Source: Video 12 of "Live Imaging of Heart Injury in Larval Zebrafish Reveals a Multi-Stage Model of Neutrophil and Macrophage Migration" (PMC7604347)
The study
The authors use a laser to make a small injury at the tip (apex) of the heart ventricle in anaesthetised zebrafish larvae 3 days after fertilisation, and follow neutrophils and macrophages in the living animal. They compare this with cutting the tail fin.

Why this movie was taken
To film both immune cell types together at a lasered heart. The label reads kdrl:mCherry;mpeg1:mCherry;mpx:GFP; the supplement's caption lists only mpx:GFP and mpeg1:mCherry. Green is mpx:GFP, the neutrophil marker. The mCherry channel appears to be shown in a brightness colour scale (blue-purple dim, orange to white bright); it carries both mpeg1, the macrophage marker, and kdrl, which marks endothelium, so colour alone does not separate these two. Single panel. Light sheet imaging is synchronised to the heartbeat, so the beating heart looks still; each frame is a maximum intensity projection of a 3D stack. The methods give one stack every 3 min. The clock shows hours post injury (hpi), from 1.0 to 25.0. Scale bar 50 µm.

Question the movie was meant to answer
After a laser injury to the heart, where are neutrophils and macrophages over time, how do they move, and do the two cell types interact?

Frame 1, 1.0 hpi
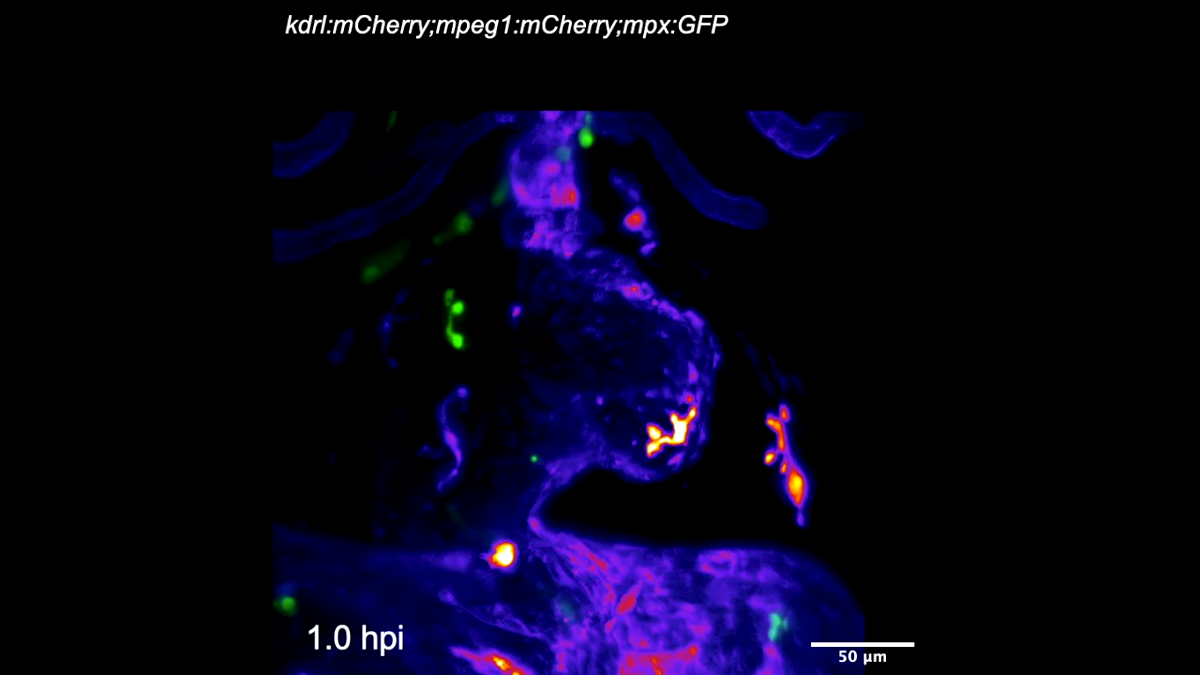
The system is the heart of a three-day-old zebrafish larva and the innate immune cells that police it. The ventricle pumps blood out through the outflow tract; endocardium, carrying kdrl:mCherry, lines its muscular wall and outlines the chamber between the outflow tract and the tissue over the yolk. Laser damage at the apex kills a small patch of heart cells, and dying cells are known from other wounds to release signals that attract leukocytes. Neutrophils (mpx:GFP) are generally fast, early and short-staying, while macrophages (mpeg1:mCherry) clear debris and can influence how long neutrophils remain. The experiment asks whether this holds in a beating organ, and whether the two cell types meet there.

At 1 hour, a macrophage appears to be at the injury already: a very bright, branched cell, far brighter than the endocardium, lies against the wall near the apex. Its shape makes it probably mpeg1-positive, though marker alone cannot prove that, and whether it was resident or recruited happened before filming. Another branched, probable macrophage lies across the pericardial space, and a rounded one near the yolk. Neutrophils are nearby but none overlaps the apex: several lie beside the outflow tract and ventricle, including a stretched, lobed one or a touching pair. Depth is lost in the projection, so overlap would not prove contact.

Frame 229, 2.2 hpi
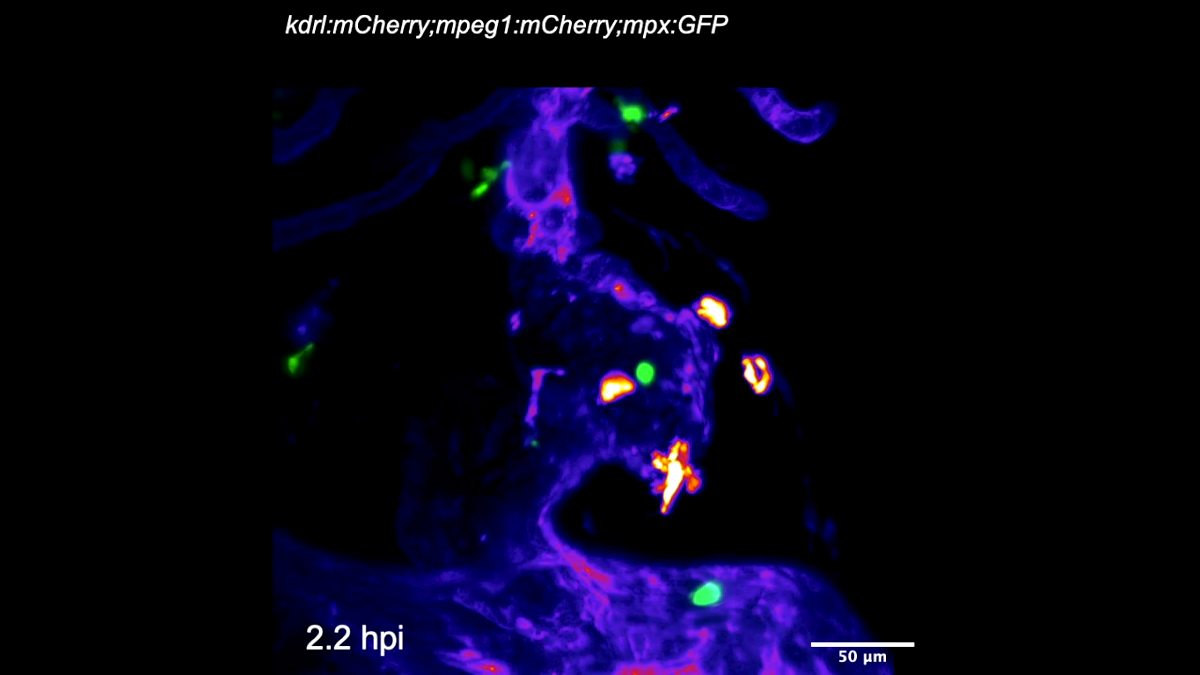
Macrophages are patrolling the heart and the space around it, rather than settling at once on the wound. The probable macrophage near the apex changed shape, stepped out over the wall by 1.3 to 1.4 hours and moved among others in the pericardial space, so the early occupant did not stay put. By 2.0 hours two macrophages had converged beneath the apex, a bright one from the pericardial space and a dimmer one from the yolk side; at 2.2 they overlap as one broad, many-armed shape. Whether either is the early occupant is unclear, because two cells crossed outside the wall at 1.6. The rounded macrophage near the yolk reached the base of the ventricle by 1.1 hours and has since held over mid-ventricle.

Neutrophils have reached the heart, but none settles at the apex. One crawled from the outflow tract to the outer wall, touched or overlapped a macrophage there for roughly 10 minutes from 1.5 hours, then was probably the cell back at the outflow tract by 1.9, a contact followed by return. The rounded neutrophil beside the mid-ventricle macrophage at 2.2 was not there minutes earlier, so blood or fluid may have carried it. Both types probably follow injury signals, but signalling between them is unproven.

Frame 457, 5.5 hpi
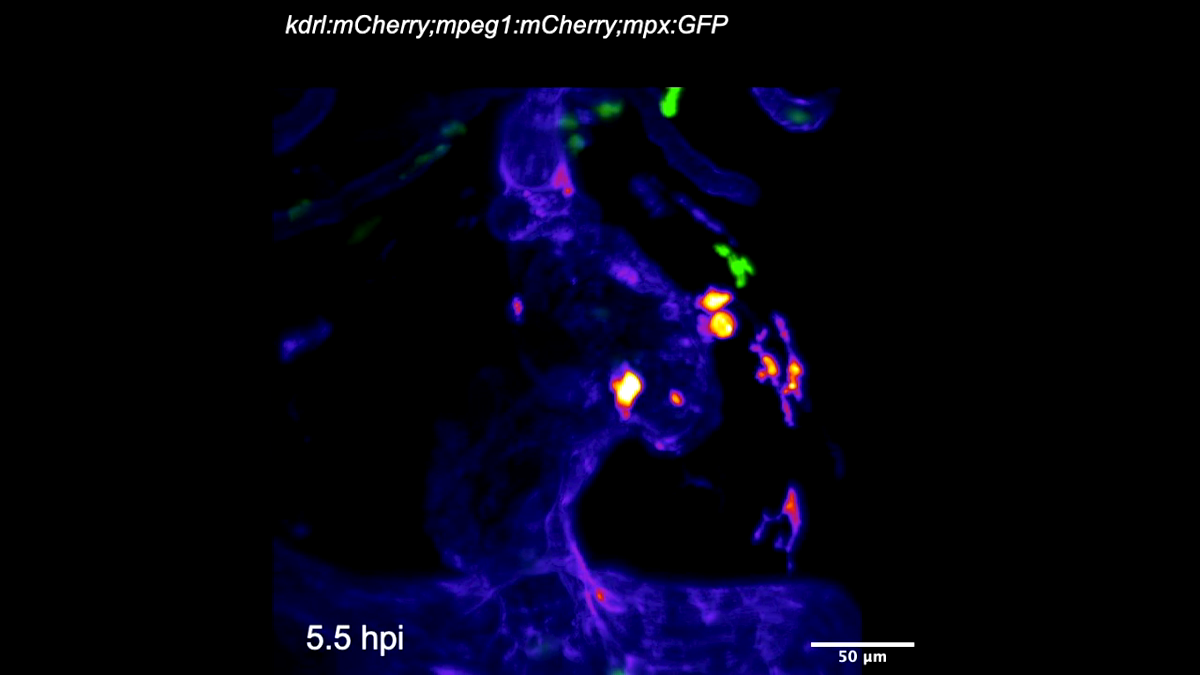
Macrophages now divide into stayers and roamers, and the roamers keep passing through the apex without holding it. The mid-ventricle macrophage has kept nearly the same place for over three hours, extending and retracting short processes, while a rounded one on the outer wall was joined by a second, and by 5.5 hours the two abut. Local adhesion or debris uptake probably holds them. The pair beneath the apex had left along the outer wall by 2.4 hours. A thin, branched macrophage then crossed the ventricle, met one rising from the yolk beneath the apex at 3.4 and had withdrawn to the yolk side by 3.9. Another lay over the apical wall from about 4.6 to 5.2 before moving into the pericardial space.

Neutrophils also visit without accumulating. One passed along the outer wall at 3.4, overlapped a macrophage beneath the apex at 3.6 and was probably the cell on the atrial side minutes later. Rounded neutrophil signals over the ventricle appear and vanish between stacks, including those near the mid-ventricle macrophage, so they are probably cells carried in blood or fluid rather than lasting partners. Another, lobed neutrophil now lies just outside the paired macrophages. A small, compact mCherry body persists near the apex; it could be debris, a macrophage fragment or an endocardial cell.

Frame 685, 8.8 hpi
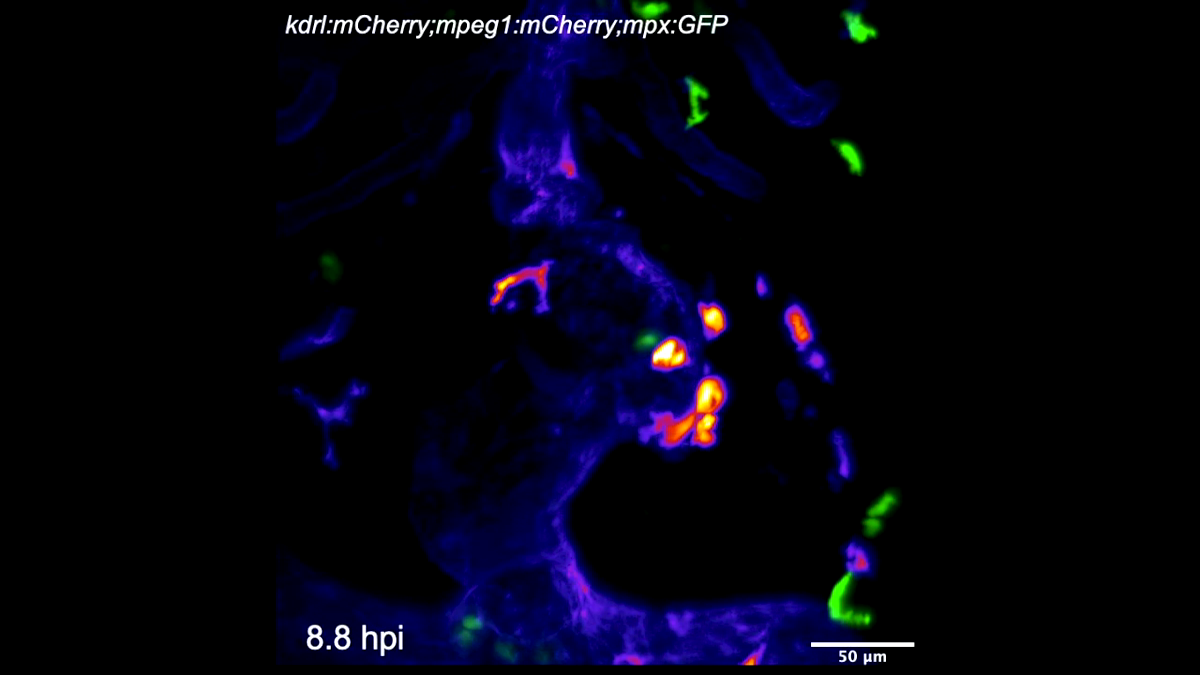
Macrophages are now concentrating at the wound, arriving from two sides. A round macrophage first visible over the atrial side of the ventricle at 6.6 hours shifted about 60 µm to the apex by 7.0, at roughly 2.5 µm/min, while a branched one came in from the pericardial space. The branched cell spread over the apical wall until about 7.2, then moved back up the ventricle, but the round one stayed. By 8.2 the two on the outer wall had pulled apart, joined by a thin bridge, and one moved apically. At 8.8 two or three abut at the apex, probably held by damaged tissue and debris, though uptake is not visible. The mid-ventricle macrophage probably shifted about 20 µm toward the outer wall between 6.0 and 6.6 hours, then held there.

Neutrophils still come and go. Rounded signals flickered over the ventricle from 5.5 to 6.1 hours, some beside the mid-ventricle macrophage, probably cells carried in blood or fluid. At about 8.0 one crawled down the ventricle at roughly 7 µm/min, passed the macrophages, reached the apex by 8.2 and was gone from it minutes later. Others gather where pericardium meets yolk, flanking or overlapping macrophages. The beaded arc along the yolk at 8.2 is probably one neutrophil caught moving during a stack; covering roughly 90 µm within 3 minutes suggests pericardial fluid carried it.

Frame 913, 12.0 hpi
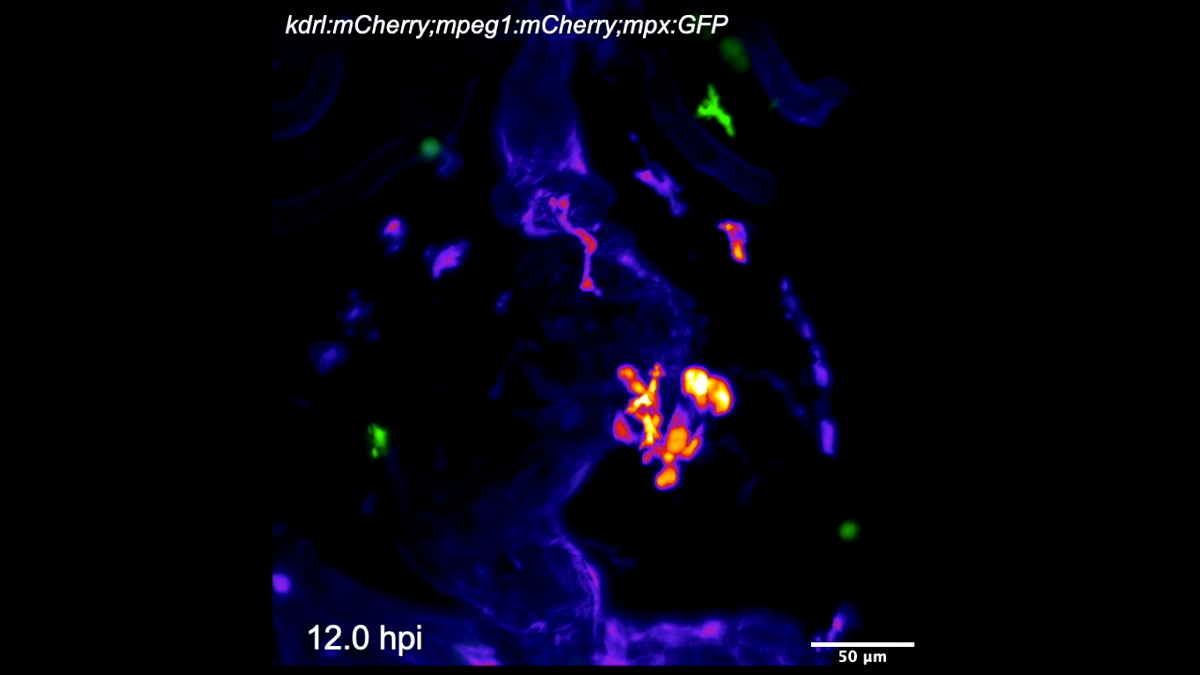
Macrophages have turned the apex into a sustained gathering point. By 9.5 hours the mid-ventricle macrophage had joined its outer-wall neighbour, and the group then tightened toward the apex. A thin macrophage supplied one visible arrival: it crawled along the ventricular wall to the outflow tract, turned back, and between 10.1 and 10.5 hours came down the wall into the cluster. By 12.0 the cluster holds several abutting macrophages, some branched and some rounded, too overlapped to count. Retention by debris and adhesion is likely.

The cluster is not closed. That same branched newcomer, by continuous position, reached about 40 µm toward the yolk by 10.9, its tip overlapping a neutrophil that had crawled up to it. The neutrophil had moved on by 11.0, crawled along the yolk side and came within about 30 µm of the yolk by 11.5. The macrophage drew back at 11.1, rounded up on the atrial side of the cluster and later re-branched into it. That fits contact of a few minutes followed by separate departures, but one projected encounter cannot show that either drove the other. Neutrophils and a macrophage also overlapped at the yolk border, yet none stayed at the wound, where neutrophil signal was rare throughout these hours.

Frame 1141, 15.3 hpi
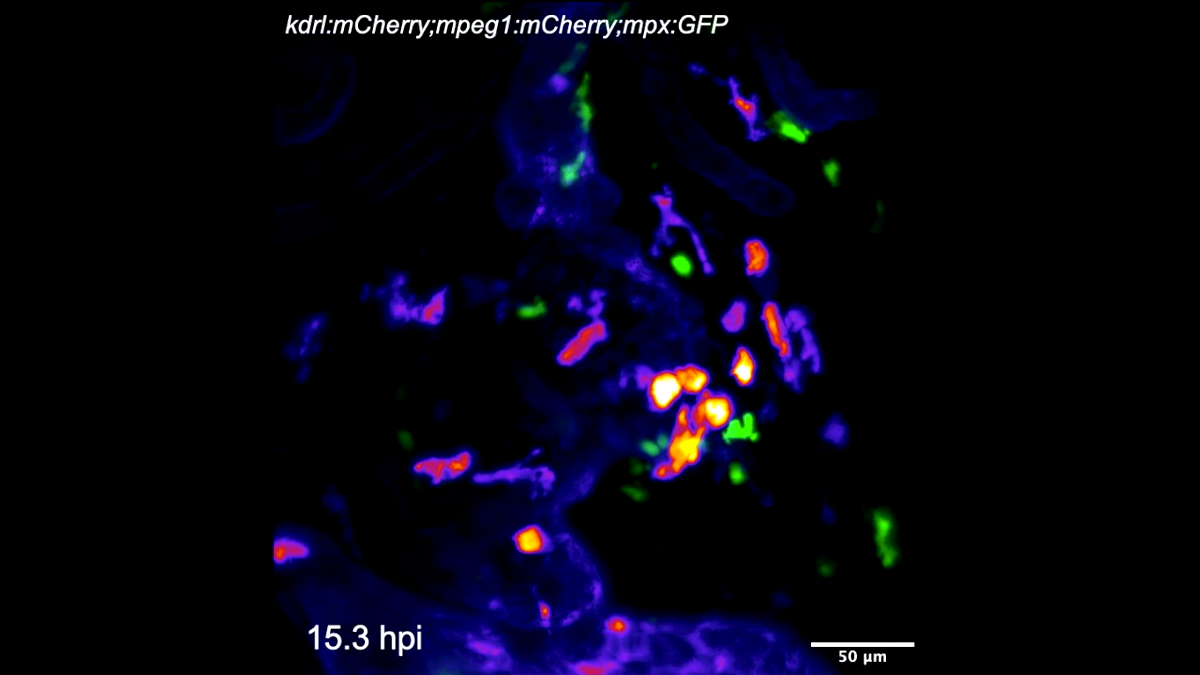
The apical macrophage cluster is changing from a tight gathering into a looser set of mostly rounded cells, and it is gaining cells as well as losing them. It stayed packed until 13.1 hours, with branched cells still reaching along the wall, then thinned and separated by 14.8. One branched macrophage beside it at 13.7 probably crawled roughly 60 µm toward the atrium over the next hour. In the same period a bright, round macrophage rose from the yolk border at 13.9, hovered beneath the apex and reached the cluster's outer edge at 14.7, then remained beside it. Rounding could mean debris uptake or weakened attachment; neither is visible. More macrophages now also lie over the ventricle and along the pericardial lining.

Neutrophils came in their strongest wave so far. At 13.7 to 13.8 one overlapped the branched macrophage beside the cluster. From 13.9 to 14.6 neutrophil signal was close to the apex in almost every stack, forming beaded loops about 70 µm across, and such trails returned at 14.9, 15.0 and 15.2. The loops are probably one or a few neutrophils swirled by beat-driven pericardial fluid during a stack. By 15.3 a lobed neutrophil borders the cluster and fainter ones overlap its edge, so the wave brings repeated passes rather than settlement.

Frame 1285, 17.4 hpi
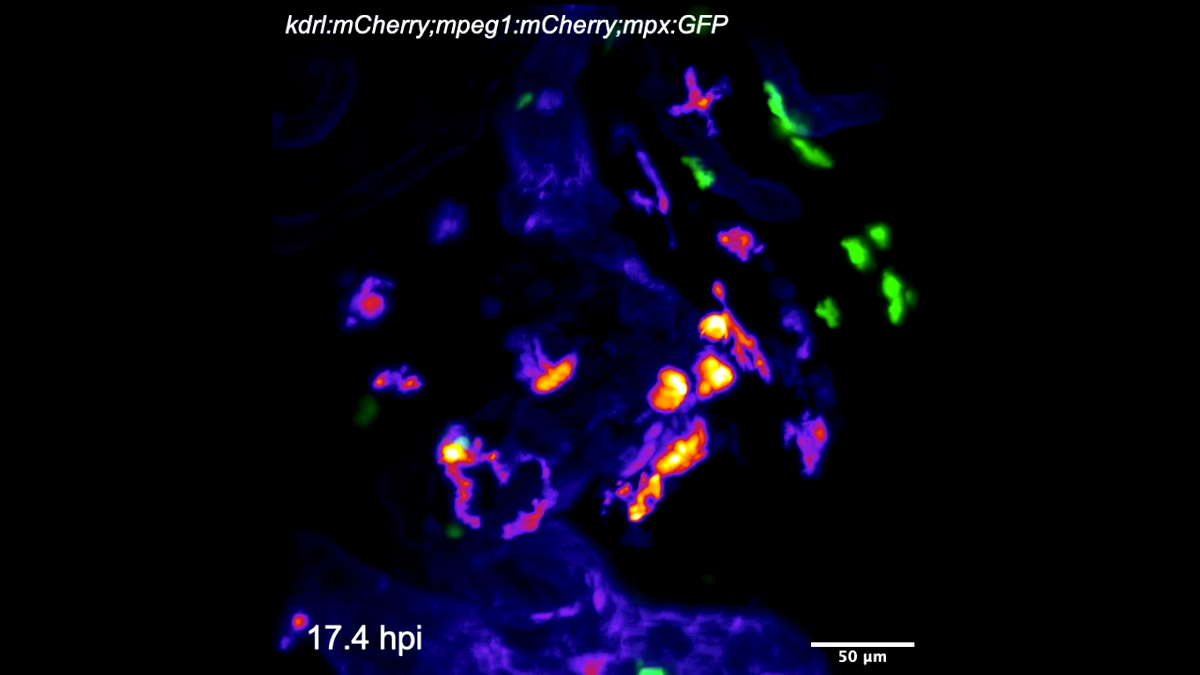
The apical macrophage group is opening out along the ventricular wall. It packed together again from 15.7 to 16.7 hours, taking in a round macrophage from the atrial side by 15.9, so the loosening seen at 15.3 was reversible. By 17.1 it had split, and at 17.4 rounded macrophages lie along the outer wall while elongated ones spread from the apex toward the yolk side. Less focused retention as debris is cleared is one explanation, but neither clearance nor cargo is visible.

Neutrophils again passed without settling. A beaded loop swept beneath the apex at 15.4, and two lay beside the cluster at 16.0 but were gone by 16.4. At 16.7 two neutrophils met a branched macrophage on the outer wall: one moved on to touch the apical group's rounded cells, while the other stayed against the branched cell until about 17.1, so contact may sometimes last some 25 minutes. Below the outflow tract a neutrophil overlapped a thin macrophage at 16.7, was clear of it by 16.9, and an overlap at 17.0 to 17.1 was a separate meeting. These pairings had ended by 17.4, when several neutrophils lie well outside the ventricle. One faint neutrophil signal overlaps a branched macrophage near the atrium, but engulfment cannot be inferred.

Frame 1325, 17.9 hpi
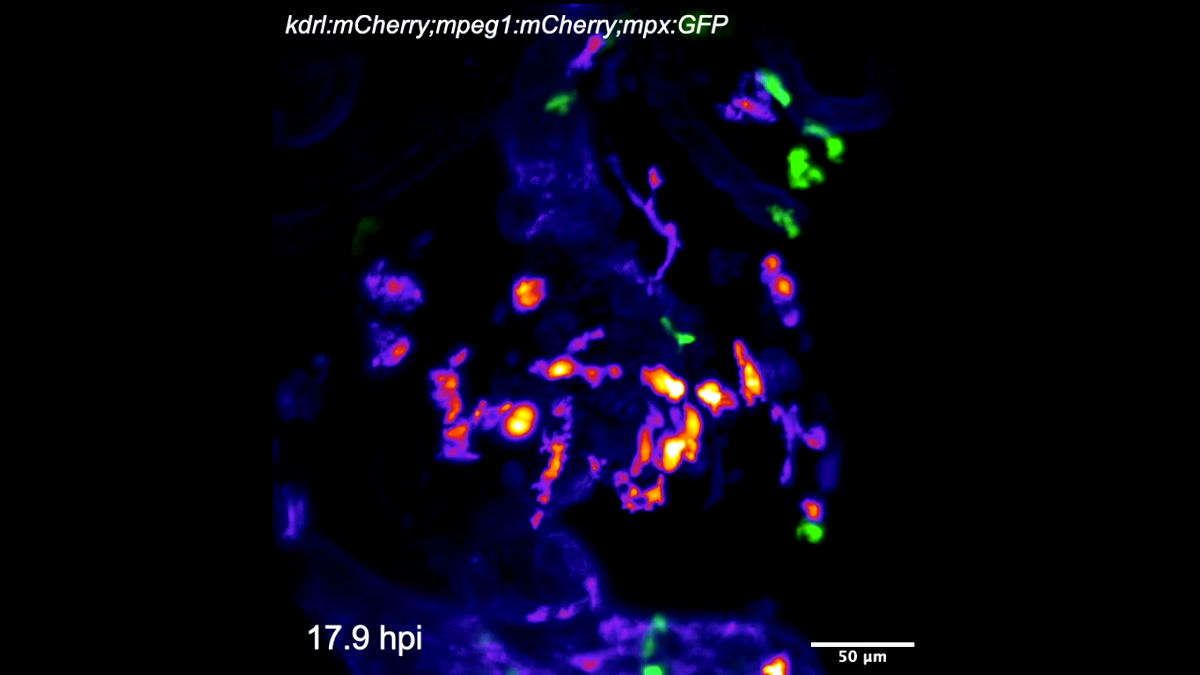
The macrophages hold a loose group along the apical wall rather than dispersing further: rounded cells remain at its outer-wall end, elongated ones in the middle and a branched one at the tip. Elsewhere they stay mobile. Two macrophages near the atrium arched into a ring by 17.5 hours, perhaps following the heart's surface, then separated by 17.7. A rounded, blurred macrophage beside the mid-ventricle cell at 17.8 probably shifted about 40 µm toward the atrium, fast enough to suggest loose attachment and help from moving fluid.

Neutrophils overlapped the apical group at 17.7 but were gone by 17.8, another short visit. One neutrophil, probably the same cell throughout, then moved from the ventricle's base toward that group at roughly 5 µm/min; its trailing tail fits crawling. The neutrophil signal near the atrial macrophage at 17.4 appeared outside its edge afterwards, which favours passing overlap over engulfment. Beside the vessel outside the heart, a neutrophil and branched macrophage stayed close from 17.7 to 17.9, supporting occasional longer encounters.

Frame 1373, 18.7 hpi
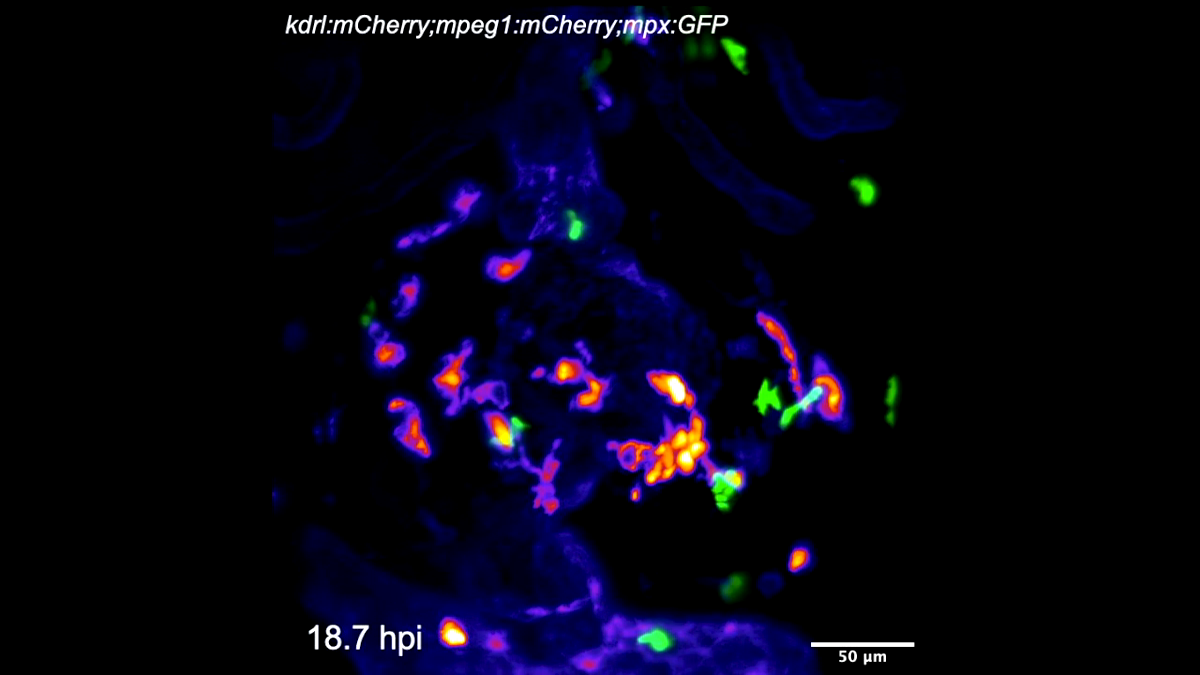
The apical macrophages are re-gathering, so the opening at 17.4 to 17.9 hours was again reversible. By 18.1 the elongated cells had drawn in and a rounded neighbour on the outer wall had left. Through 18.4 a compact core held with one rounded macrophage beside it, and by 18.7 it is a dense, lobed cluster. Continued adhesion to damaged tissue or to each other could explain this. Elsewhere, a rounded macrophage probably shifted about 45 µm over the ventricle between 18.3 and 18.4, again suggesting loose attachment.

Neutrophils made two separate visits. The fan of spots beside the apex at 18.1 was gone by 18.2, and is probably one or a few neutrophils rocked by pericardial fluid during the stack. Others flanked the cluster at 18.6. At 18.7 a banded neutrophil overlaps the end of a macrophage process reaching outward, perhaps tethered while swaying. Outside the ventricle, a stretched neutrophil overlaps macrophages at 18.4 and another overlap is present at 18.7, though its identity is uncertain. A neutrophil at the yolk border barely moved from 18.1, so not all are roaming.

